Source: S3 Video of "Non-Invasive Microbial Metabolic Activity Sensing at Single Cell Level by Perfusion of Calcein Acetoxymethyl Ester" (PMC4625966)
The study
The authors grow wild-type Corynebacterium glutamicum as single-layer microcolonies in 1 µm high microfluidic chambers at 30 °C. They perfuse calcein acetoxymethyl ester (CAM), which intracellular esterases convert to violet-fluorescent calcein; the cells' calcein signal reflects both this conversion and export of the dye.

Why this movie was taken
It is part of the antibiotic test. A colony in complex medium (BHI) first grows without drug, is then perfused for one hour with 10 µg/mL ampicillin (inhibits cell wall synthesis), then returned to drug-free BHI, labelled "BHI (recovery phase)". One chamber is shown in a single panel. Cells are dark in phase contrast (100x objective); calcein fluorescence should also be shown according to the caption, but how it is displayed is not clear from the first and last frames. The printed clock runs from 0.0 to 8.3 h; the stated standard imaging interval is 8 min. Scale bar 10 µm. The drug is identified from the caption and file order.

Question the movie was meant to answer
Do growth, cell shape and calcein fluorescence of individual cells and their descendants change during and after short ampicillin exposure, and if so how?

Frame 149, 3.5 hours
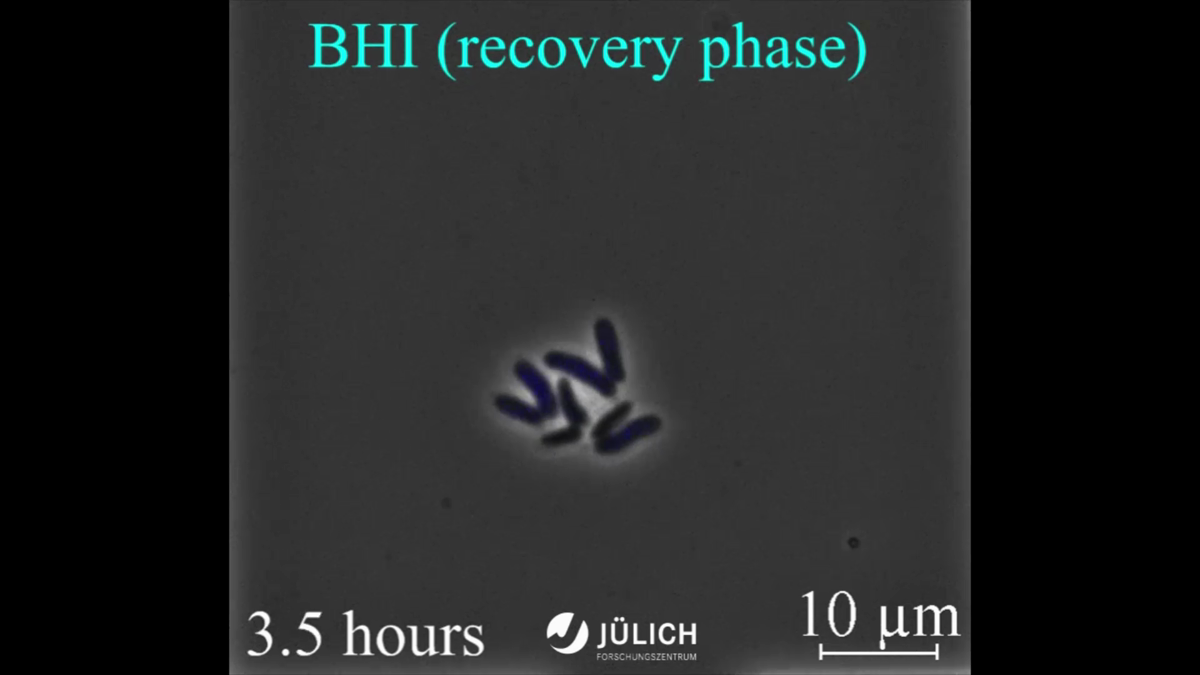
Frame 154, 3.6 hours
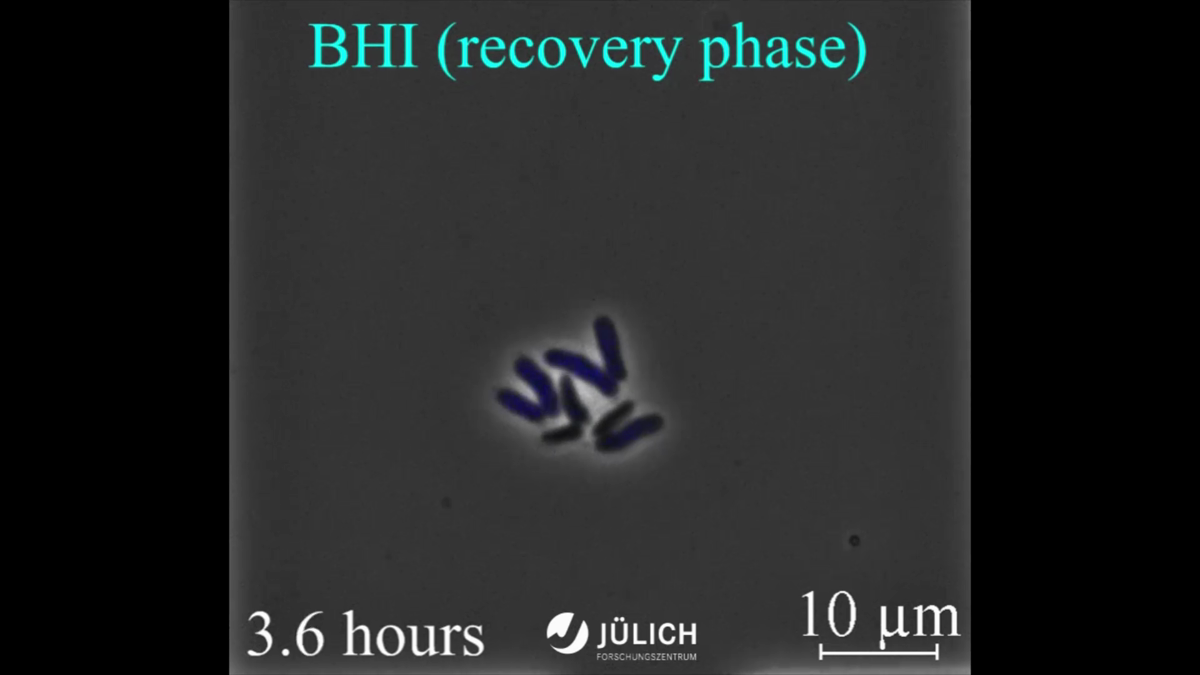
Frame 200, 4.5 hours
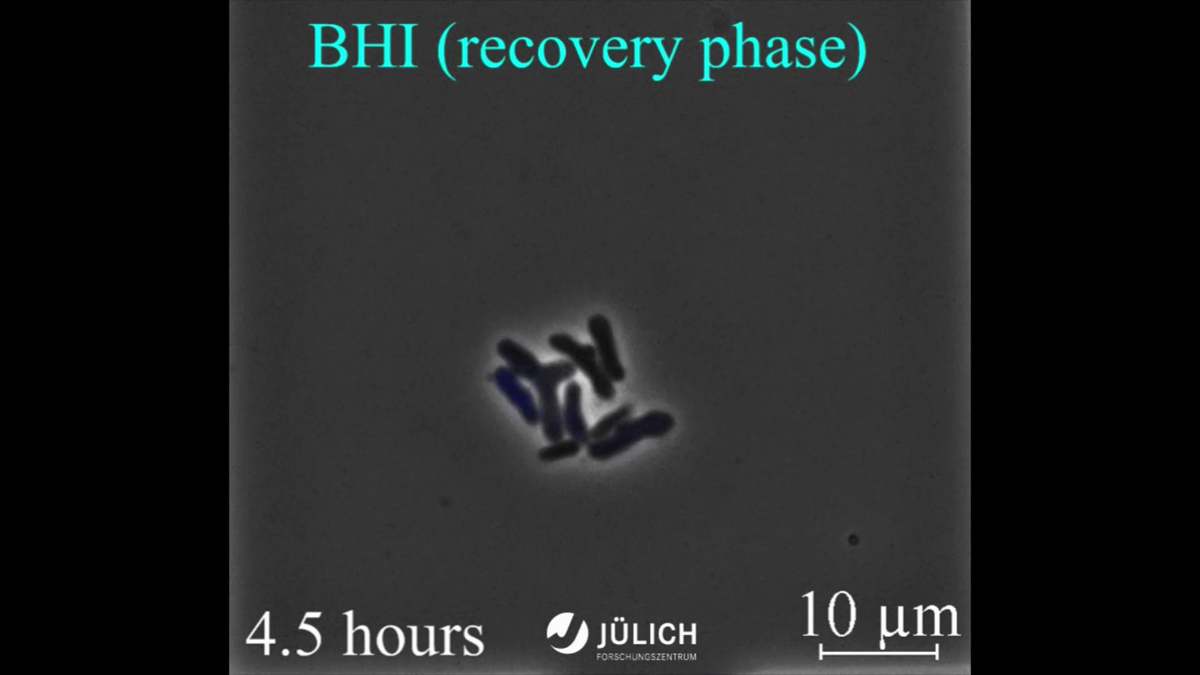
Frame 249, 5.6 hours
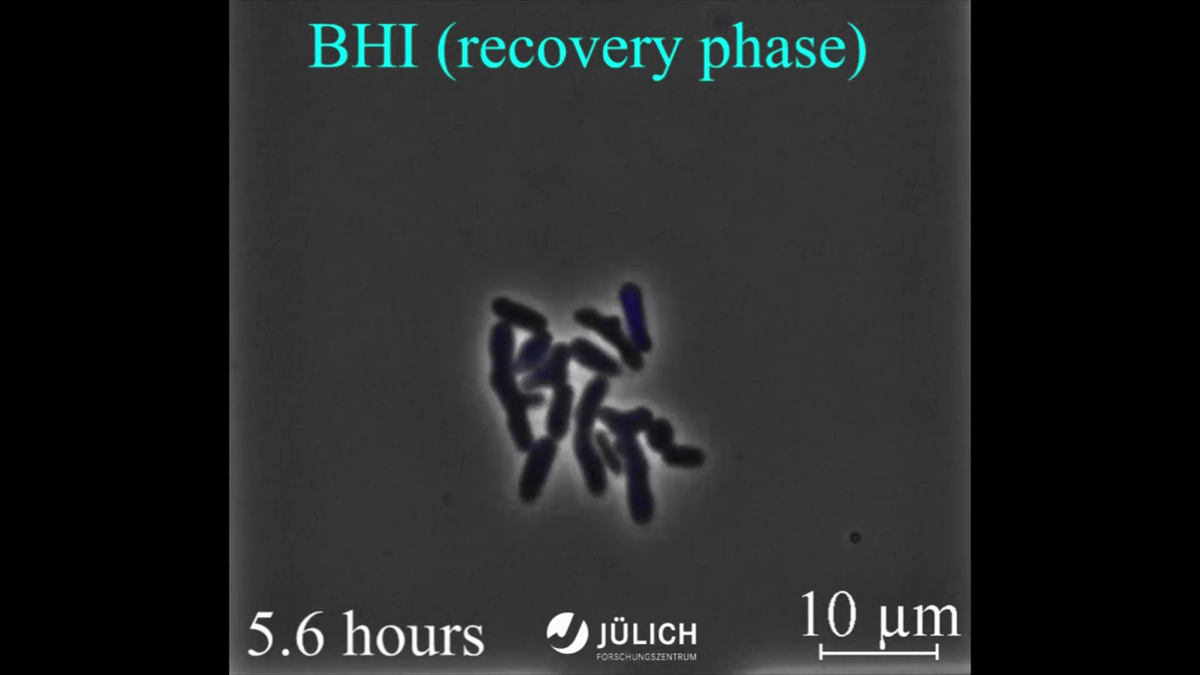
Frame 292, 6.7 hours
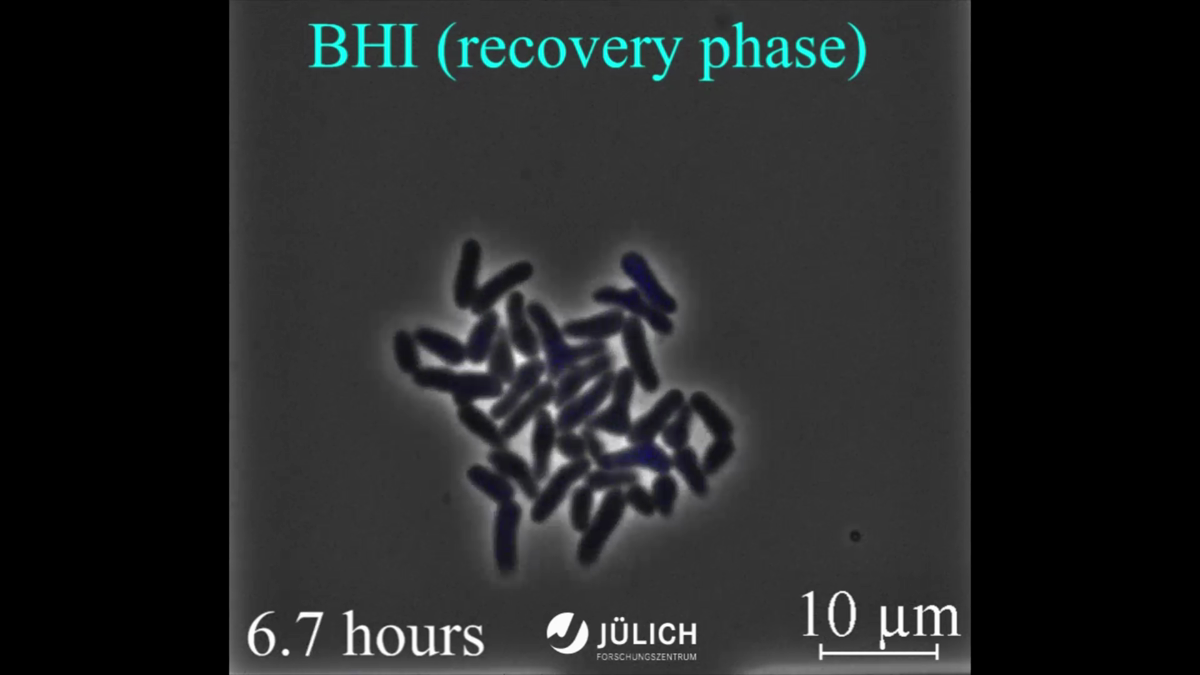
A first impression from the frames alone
Regrowing cells branch after drug removal, sometimes from near mid-cell. Seen: during the drug the rods only stop. From about 3.9 h, roughly two hours after washout, the inner left cell swells and sends out an arm near mid-cell; the flank cell and the outer left cell branch later. Known: this genus grows from poles through DivIVA, which also gathers at septa. Inference: a stalled septum may become a new growth pole when penicillin-binding proteins return, so the branch could be a delayed record of the cell-cycle stage at the time of the drug. A locally weakened wall patch is the alternative.

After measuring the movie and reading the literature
After ampicillin, regrowing bacteria branch near mid-cell
In one small colony recovering from a one-hour ampicillin pulse, four of the eight bacteria bulged on one side near their middle and three of the bulges grew into arms; this may be a failed division during recovery, but no division marker was imaged, and two cells reached a similar length without bulging.

The cause of these branches cannot be tested here: the movie has no marker for septum, DivIVA or new wall, and it is the only ampicillin movie. What can be tested is where, when and in which cells they arise.

Corynebacterium glutamicum grows from its poles, so a side arm means growth where none belongs. The reported arms are real. The inner left cell swells on one side at about 3.7-3.9 h, nearly two hours after washout, and grows an arm. The right flank cell follows from about 4.3 h; the outer left cell thickens at about 4.5 h and has an arm after 5 h. A top cell, missed before, bulges but grows no arm. So 4 of 8 cells bulge and 3 of 8 make arms. All four first bulges lie at about 0.38-0.58 of cell length. Later knobs on existing arms are off the middle. I saw no arms in sampled frames of the chloramphenicol pulse or untreated colonies; automatic counting agrees at a strict cutoff and is spoiled by crowding at a looser one.

The first reader's idea, a stalled septum recording cell-cycle stage, fares poorly. All eight cells had just separated from their mothers, two pairs by about 1.0 h and two just after the drug began. The left sisters, equal in age, bulge about 0.7 h apart. An early FtsZ ring in newborns is not excluded.

I favour, at about 45%, a division attempted at mid-cell during recovery that fails and becomes a growth zone. Two cells bulge within the mothers' pre-division range of 5.1-5.9 µm and two above it. But the centre cell passes that length and divides with no arm, and the second top cell reaches it and stops: four of six, not a rule. Weak drug-exposed wall is nearly as likely, since polar growth leaves that wall in the middle and one cell bends there early.

The source paper already says ampicillin caused elongated and bifurcated cells and asymmetric division; Fig 10 shows only calcein and growth rate. Branching after division defects is known in C. glutamicum, and septal DivIVA becoming a pole in a mycobacterial mutant. What is left is small: position, timing and parentage of four bulges in one colony.

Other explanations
1. Weakened drug-exposed side wall gives way when growth returns: about 33%. For: polar growth leaves that wall in the middle, so a central site is partly expected; L2 bends there early; T1 stays a bulge; off-centre knobs. Against: all four first sites are within about 0.12 of the middle (weak at n=4); three bulges become rod-like arms. Not separable here without a label.
2. The first reader's version, a septum stalled by the drug acting as a record of cell-cycle stage: about 12%. Against: all eight cells separated between about frame 45 and 57, so an advanced septum in them is unlikely; sisters L1 and L2, of equal age, bulge about 0.7 h apart. Not excluded: an early Z-ring in newborns.
3. Neighbours or chamber space steer the bulge: about 7%. For: L2, T1 and R2 have close neighbours. Against: no arms seen in crowded CHL and BHI colonies.
4. Overlap, focus or repeated-frame artefact: about 3%. Arms persist and lengthen over many distinct images.

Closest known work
Nearest for the observation: PMC4625966 (source; passages and Fig 10 opened) already reports bifurcated cells after AMP. Left over: bulge position, timing and parentage in four cells.
Nearest for the mechanism: PMC5430687 (passages opened): M. smegmatis ami1 mutant; septal DivIVA foci become ectopic poles in 165 of 226 branching cells, lateral ones in 61. Differs: mutant, other genus, no drug.
PMC7118173 (passages opened): SepF depletion in C. glutamicum gives elongated, later branched cells; branches described at misplaced lateral sites.
PMC6683498 (passages opened): some ftsR-deleted C. glutamicum cells branch, strongly with low ftsZ.
PMC3989709 (passages opened): review; low FtsZ or extra divS gives ectopic growth; low ftsI gives shape defects and induces divIVA.
PMC12393619 (passages opened): septal recruitment of Wag31/DivIVA in C. glutamicum.
PMC8262863 (passages opened): PBP/RodA and polar growth; no branching passage found.
PMC5296602 (search summary only, not opened): ethambutol blocks apical growth.

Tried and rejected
First automatic branch counter returned no output; the second is only partly useful. A possible untreated side bud was read as a captured particle. A strict length rule ("cells bulge when they reach division length") was tested with mothers measured the same way and not upheld: T1 and R2 are longer, C and T2 do not bulge. Later Y or triangular cells were not traced, so new branches and old Y cores are not told apart.

